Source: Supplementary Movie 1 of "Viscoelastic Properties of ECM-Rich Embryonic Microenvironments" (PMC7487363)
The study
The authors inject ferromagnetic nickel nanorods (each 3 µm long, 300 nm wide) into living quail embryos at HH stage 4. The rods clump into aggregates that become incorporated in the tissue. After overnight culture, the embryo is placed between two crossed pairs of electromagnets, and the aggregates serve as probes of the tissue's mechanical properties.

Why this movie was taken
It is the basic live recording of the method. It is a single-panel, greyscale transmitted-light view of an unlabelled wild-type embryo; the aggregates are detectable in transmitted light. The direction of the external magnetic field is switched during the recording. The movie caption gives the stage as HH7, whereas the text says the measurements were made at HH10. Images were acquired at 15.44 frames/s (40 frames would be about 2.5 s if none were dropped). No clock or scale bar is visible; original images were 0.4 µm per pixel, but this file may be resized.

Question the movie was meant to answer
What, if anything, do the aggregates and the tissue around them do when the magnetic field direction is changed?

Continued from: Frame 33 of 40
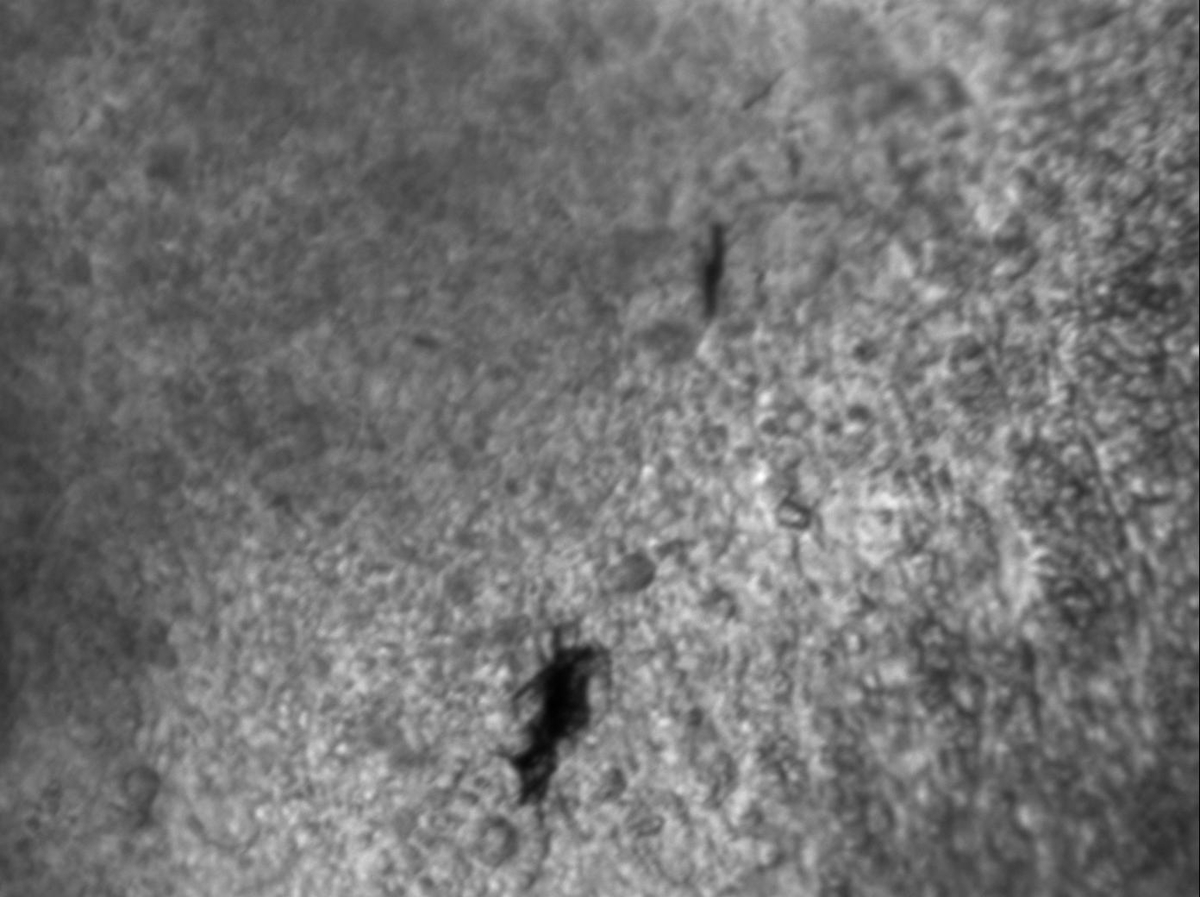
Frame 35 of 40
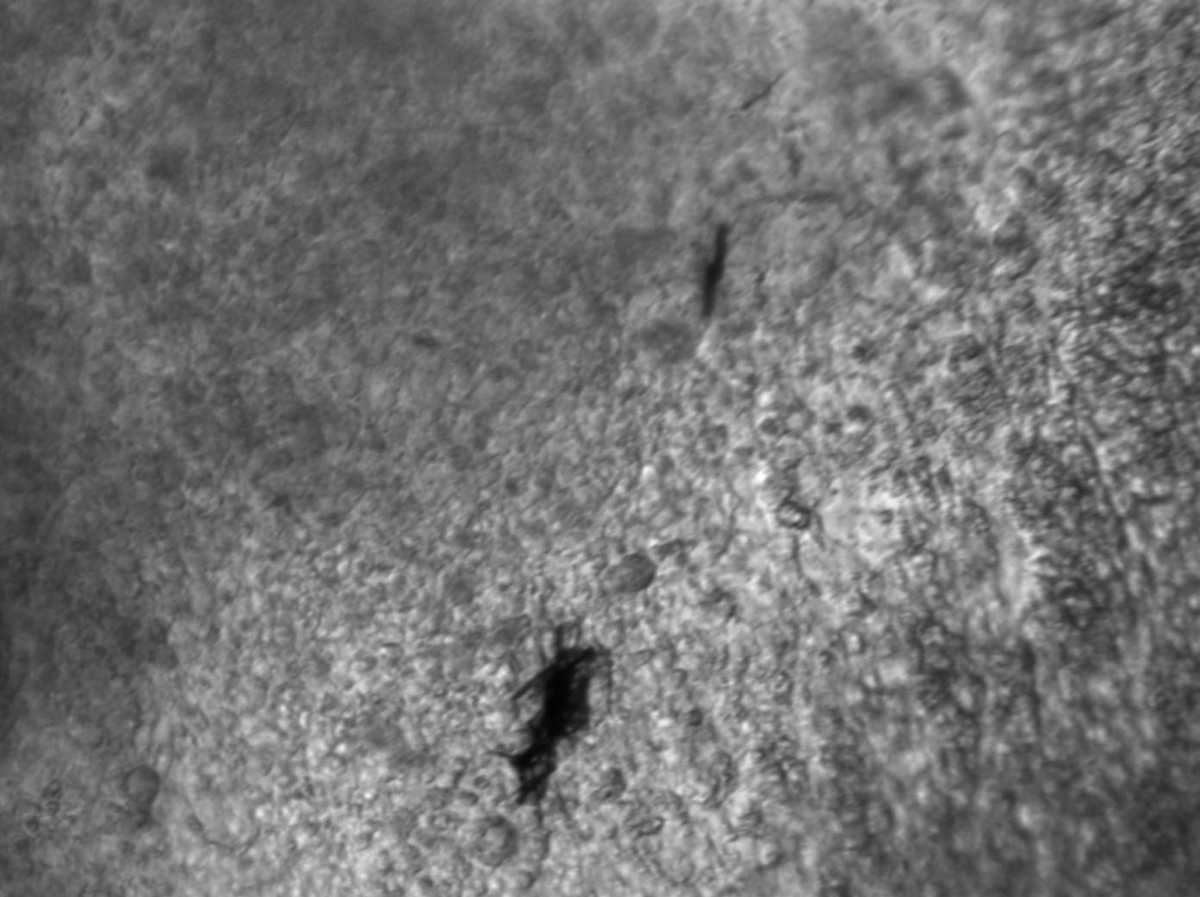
The tissue lets the fourth return continue gradually, unlike the earlier quick swings. The slender aggregate leans about 5° further clockwise over two frame intervals (about 0.13 s), turning about its centre, roughly 3.5° in the first and 1.4° in the second. Its lean is now about 13° from upright, well short of the roughly 34° of the earlier returned poses, so this return is both smaller and already slowing.

The likeliest explanation is that the field was switched off or weakened this time. Stretched matrix, adhesions and cytoskeleton would then recoil mainly under their own elasticity against viscous drag, whereas earlier returns were also driven magnetically. A local change in the tissue, or a different field direction, could look similar.

The large aggregate turns a degree or two clockwise, its lower tip shifting slightly. Its spikes sharpen along with the whole field, so focus explains that change. The rounded cell and others around the large aggregate keep easing back toward their original places but have not reached them, as expected of a relaxing tissue.

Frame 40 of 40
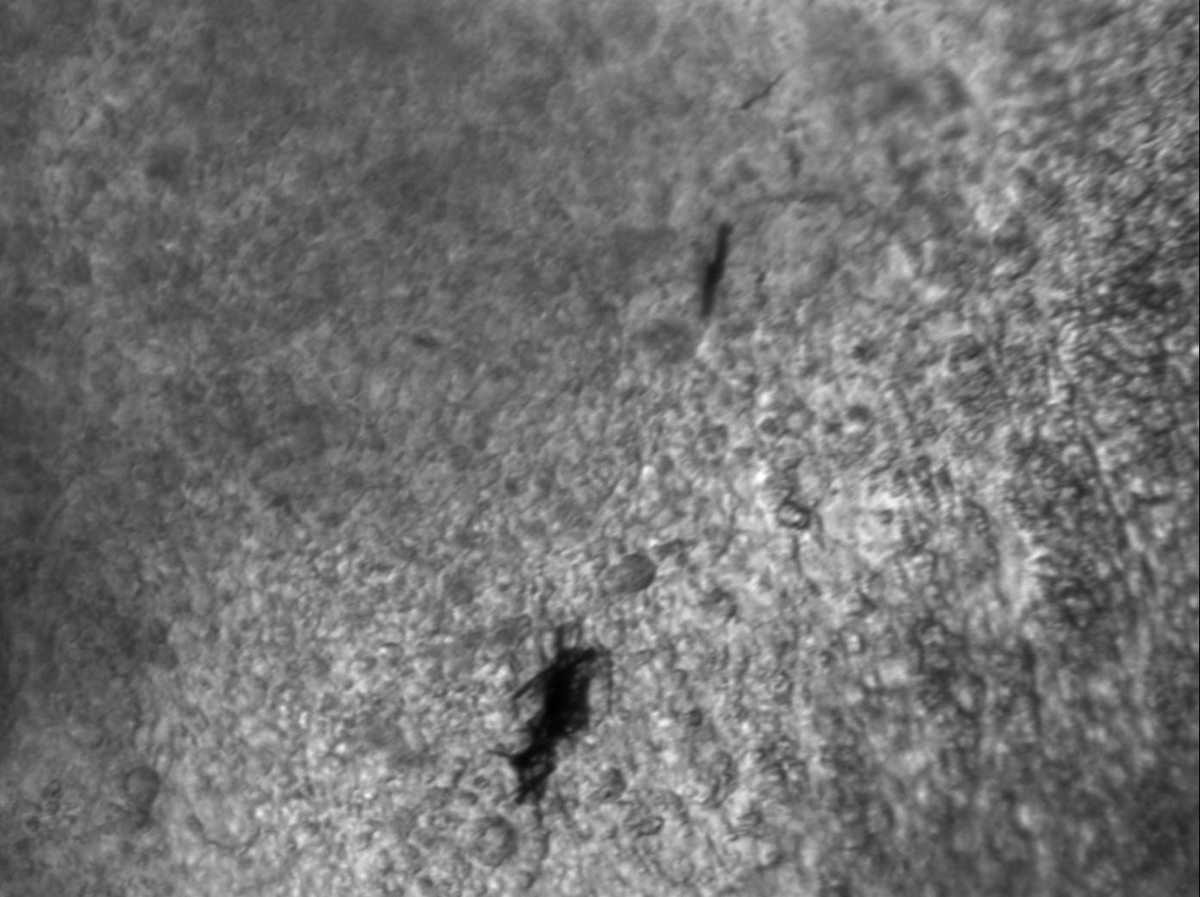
The tissue relaxes slowly into an intermediate, probably unloaded state, with the slender aggregate between its two driven poses. Over five frame intervals (about 0.32 s) it leans about 2° further clockwise in steadily smaller steps, reaching 15°, and the large aggregate turns by about half a degree.

The fifth counterclockwise turn, due around frame 37, does not come, so the alternating field has probably stopped. If so, stretched matrix, adhesions and cytoskeleton pulled the slender aggregate back from upright, slowed by viscous drag. A free aggregate would have stayed where the field left it. The larger, faster earlier returns were then probably driven past this rest position by a redirected field, so they were not pure recoil. A steady field in a new direction could also hold this pose.

Cells around the large aggregate creep back with it and recover roughly four fifths of their counterclockwise shift. The slender aggregate remains about 5–6° short of its starting lean and the large one about 1°, all in the direction of the last twist. Four cycles leave no visible tearing, but recovery is still incomplete when the recording ends, through either slow viscous relaxation or a small permanent deformation.

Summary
Embryonic tissue resists a local twist through matrix fibres, cell adhesions and cytoskeleton, which store elastic strain, and through fluid and rearranging contacts, which dissipate it. Here nickel aggregates supply the twist when the field turns their magnetic moments. Times assume no dropped frames.

Both aggregates rest at first, then turn counterclockwise from about 0.2, 0.8, 1.2 and 1.8 s (frames 4, 13, 20, 29) and back from about 0.5, 1.0, 1.6 and 2.1 s (frames 8, 17, 25, 33). The slender aggregate swings about 34° between its two driven poses and the large one about 9°; the starting pose lies between the two. Most of each turn takes one or two frames, then a slowing creep of several degrees follows over about 0.2 s. Cells around each aggregate swirl with it, to and fro.

The last return is smaller and slower, and no fifth turn follows. By 2.5 s aggregates and cells lie near, but not at, their starting positions, which suggests the field stopped and the tissue recoiled.

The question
When the field direction changes, both aggregates rotate together, nearly in place, and repeatably, and the tissue around them is dragged round in the same sense. Cell displacement is small, a few per cent of a cell width for the rounded cell near the large aggregate. It is greatest beside the aggregate and falls to a small fraction about two aggregate lengths away. The movie answers this part clearly: compare frames 3, 7, 12 and 40. Frames 29 and 33 are less useful because the whole field blurs. In the companion recording of the same slender aggregate, labelled fibrillin and fibronectin matrix also turns with it, so matrix as well as cells takes up strain.

It answers the mechanical meaning only partly. The driven returns overshoot the starting pose, so recoil alone cannot explain them. The final slow return (frames 33–40) is the best evidence for elastic restoring force with viscous delay. Without a record of field direction and strength, part of the creep could be a gradual field change, and no modulus or viscosity can be read.

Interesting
The slender aggregate ends 5–6° short of its starting lean and the large one about 1° short, with nearby cells still displaced in the direction of the last twist. The offset is clear; whether it is unfinished recovery or plastic strain in matrix and adhesions is not. Recording for minutes after switch-off would test it, as would ending on a clockwise load, which should reverse the offset, and repeating after hyaluronidase or actin inhibition.

The large aggregate turns much less than the slender one, yet for its size drags neighbouring cells several times more per degree. Its many spikes probably anchor it in more matrix and cell contacts, while the slender one may slip, tilt or lie in softer material or at another depth. Partial cancelling of its rods' moments could also limit its turn. Measuring each aggregate's moment in a fluid of known viscosity, and imaging labelled matrix around both, would help separate these.

The slender aggregate's side projection appears on counterclockwise turns and vanishes on returns, and it looks shorter when upright. It probably tilts or rolls, possibly because its surroundings are mechanically uneven in depth, though a moment off its long axis could do the same. I am fairly sure of the pattern, not the cause. Fast three-dimensional imaging with labelled matrix would test it.

